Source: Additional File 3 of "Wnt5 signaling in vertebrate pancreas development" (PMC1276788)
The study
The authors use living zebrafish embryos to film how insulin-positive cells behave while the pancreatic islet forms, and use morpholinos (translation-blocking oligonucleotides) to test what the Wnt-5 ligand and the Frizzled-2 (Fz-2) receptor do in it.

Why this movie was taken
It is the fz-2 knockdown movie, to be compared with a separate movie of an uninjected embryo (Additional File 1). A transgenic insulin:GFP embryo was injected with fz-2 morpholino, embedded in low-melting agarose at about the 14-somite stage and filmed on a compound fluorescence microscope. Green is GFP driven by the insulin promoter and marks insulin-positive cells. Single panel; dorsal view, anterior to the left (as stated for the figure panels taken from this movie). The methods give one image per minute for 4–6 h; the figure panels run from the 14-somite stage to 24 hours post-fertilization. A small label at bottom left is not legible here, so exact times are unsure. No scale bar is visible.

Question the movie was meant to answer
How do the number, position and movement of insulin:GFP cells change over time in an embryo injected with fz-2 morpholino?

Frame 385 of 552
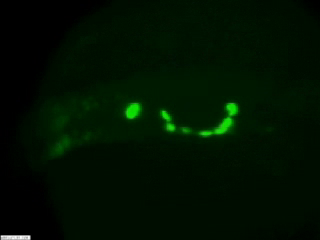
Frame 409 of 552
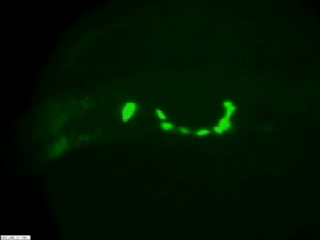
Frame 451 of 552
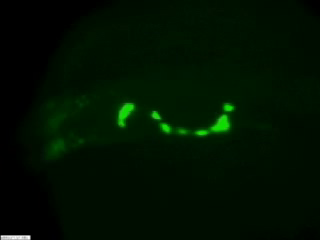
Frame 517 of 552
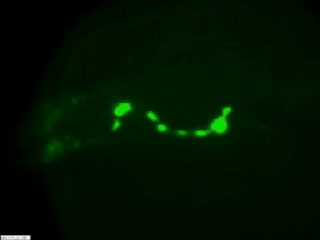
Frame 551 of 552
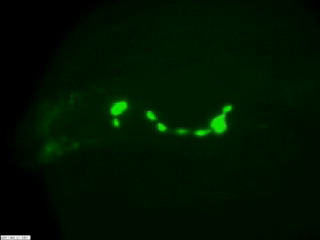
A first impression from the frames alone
The posterior mass seems to trade its two contacts: when the midline bridge is strong the chain link is weak, and the reverse. Seen: around frame 409 the bridge to the first-row partner is a wide column while the largest chain member is loose. At frames 451-488 the bridge is broken or nearly so, and the chain member joins more and more broadly. At frames 503-517 the bridge returns, the chain link thins to a neck, and the mass rounds up. The notes treat the two contacts separately. Inference: a contractile mass under tension from both sides, or a limited adhesive surface, could make the contacts compete. That would help explain why recruitment stays incomplete although adhesion works. Coincidence and projection overlap remain possible, because only about two exchanges are visible.

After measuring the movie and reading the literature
One cell seems to cross; no contact see-saw
In one zebrafish embryo depleted of the Frizzled-2 receptor, two links to a cluster of insulin cells wax and wane without a demonstrable trade-off, and the single breaking of the first broad link looks like one cell's worth of material passing from one cluster to the other.

Limits first: this is one embryo, about two slow exchanges and one transfer event, without cell labels, depth or a second fz-2 morphant movie. Cause and mechanism are untested.

Insulin-positive cells form a chain ending in a posterior mass. The mass touches a partner cluster across the midline (the bridge) and the first chain cell (the chain link). The first reader proposed that it trades one contact for the other.

The snapshots are right. The bridge is broad at frames 396-424 while the chain link is weak; the bridge is below threshold at 440-478; the chain link peaks at 475-495; the bridge is back by 500.

The trade-off is not demonstrated. Overall rho is -0.48, but only about seven effective samples remain and surrogates give p = 0.23. Ten-frame changes are uncorrelated, and directions are opposite in 17 of 34 frames. The sign is positive at 440-500 and negative at 490-551; both links are strong at 500-515. A delayed relation reaches r = -0.83, with p of 0.09 to 0.20 after correcting for the search. An unclaimed pair of chain links scores the same rho with a lower p. The change test would find an unlagged coupling of 0.6 in 95% of simulations but one of 0.4 in only 48%, and the level test is weaker. Weak or delayed competition stays open.

One of one bridge breaks fits a simpler event. The column first hangs from the partner with its weak neck on the mass side. From frame 421 to 459 the weaker neck is on the partner side in all 39 frames, until the column belongs to the mass. Partner area halves, 119 to 59 px, and does not recover. Mass area rises 186 to 227 px at the same threshold, but it also swings by about 30 px without a transfer, so this is modest support. Single chain elements are 50-70 px. I infer that about one cell crossed; overlap in depth remains possible.

In the one uninjected movie a midline column and a trailing link are present together, by eye.

The source paper reports random movement and failure to merge. Fig. 1M and 1N bracket the event without comment; Figs 2 and 5 show fixed fz-2 morphants with separate patches, and Additional File 2 uninjected coalescence. The nearest opened paper, PMC5818004, already describes thin links that broaden as islet cells coalesce. What is left as new is one probable transfer between clusters in one fz-2 morphant.

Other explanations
1. Contact competition by tension or limited adhesive surface. For: rho -0.48, opposite trends at 385-400 and 490-551, lagged r -0.83 (p = 0.09-0.20). Against: p = 0.23 at zero lag, change correlation zero, positive r at 440-500, both links strong at 500-515. About 7%. Weak or delayed competition is not excluded, and it could coexist with a transfer.
2. Column is a partner protrusion that retracts. Against: the partner-side neck breaks and partner area never recovers. About 6%.
3. Overlap in depth or focus: part of the partner slides under the mass or out of focus. For: projection, 4-7% lower summed area, mass-area swings without transfer. Against: column followed continuously. About 12%.
4. Cell division filling the gap. Against: summed area does not rise. About 2%.
5. Drift or repeated frames. Against: checks. Under 2%.

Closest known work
PMC5818004 (passages opened; nearest): zebrafish endocrine cells move along narrow connections, and filopodia turn into broader connections with shifting cytoplasm as cells coalesce. Same: thin links broaden and cells join. Different: larval secondary islet, confocal, no fz-2 loss. Left as new: one likely cell-sized transfer between clusters of opposite rows in one fz-2 morphant; a contact trade-off would also be new but is not demonstrated.
PMC7546031 (passages opened): some islet-cell contacts are transient and some stretch and break; clustered cells keep forming contacts. Different: secondary islets, no competition between links in the passages read.
PMC1276788 (source, opened): same embryo; random movement and failure to merge only.
PMC5450312 (abstract seen only): endoderm planar polarity; background.

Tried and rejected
Level correlation of width, flux and weakest-point intensity (negative, not significant for intensity; significance not tested for the other two); change correlation (zero); lag scan with correction (not significant); other chain links as controls (one unclaimed pair scored p = 0.012 uncorrected); sub-windows (sign flips); power simulations; areas at four thresholds and in 10-frame bins, which showed mass swings of about 30 px without transfer; drift and duplicate checks. The area jump at frame 420-421 in a check is the cutting line moving across the column, so it is not counted as growth. The uninjected movie was compared by eye only, because its mass is clipped and merging.

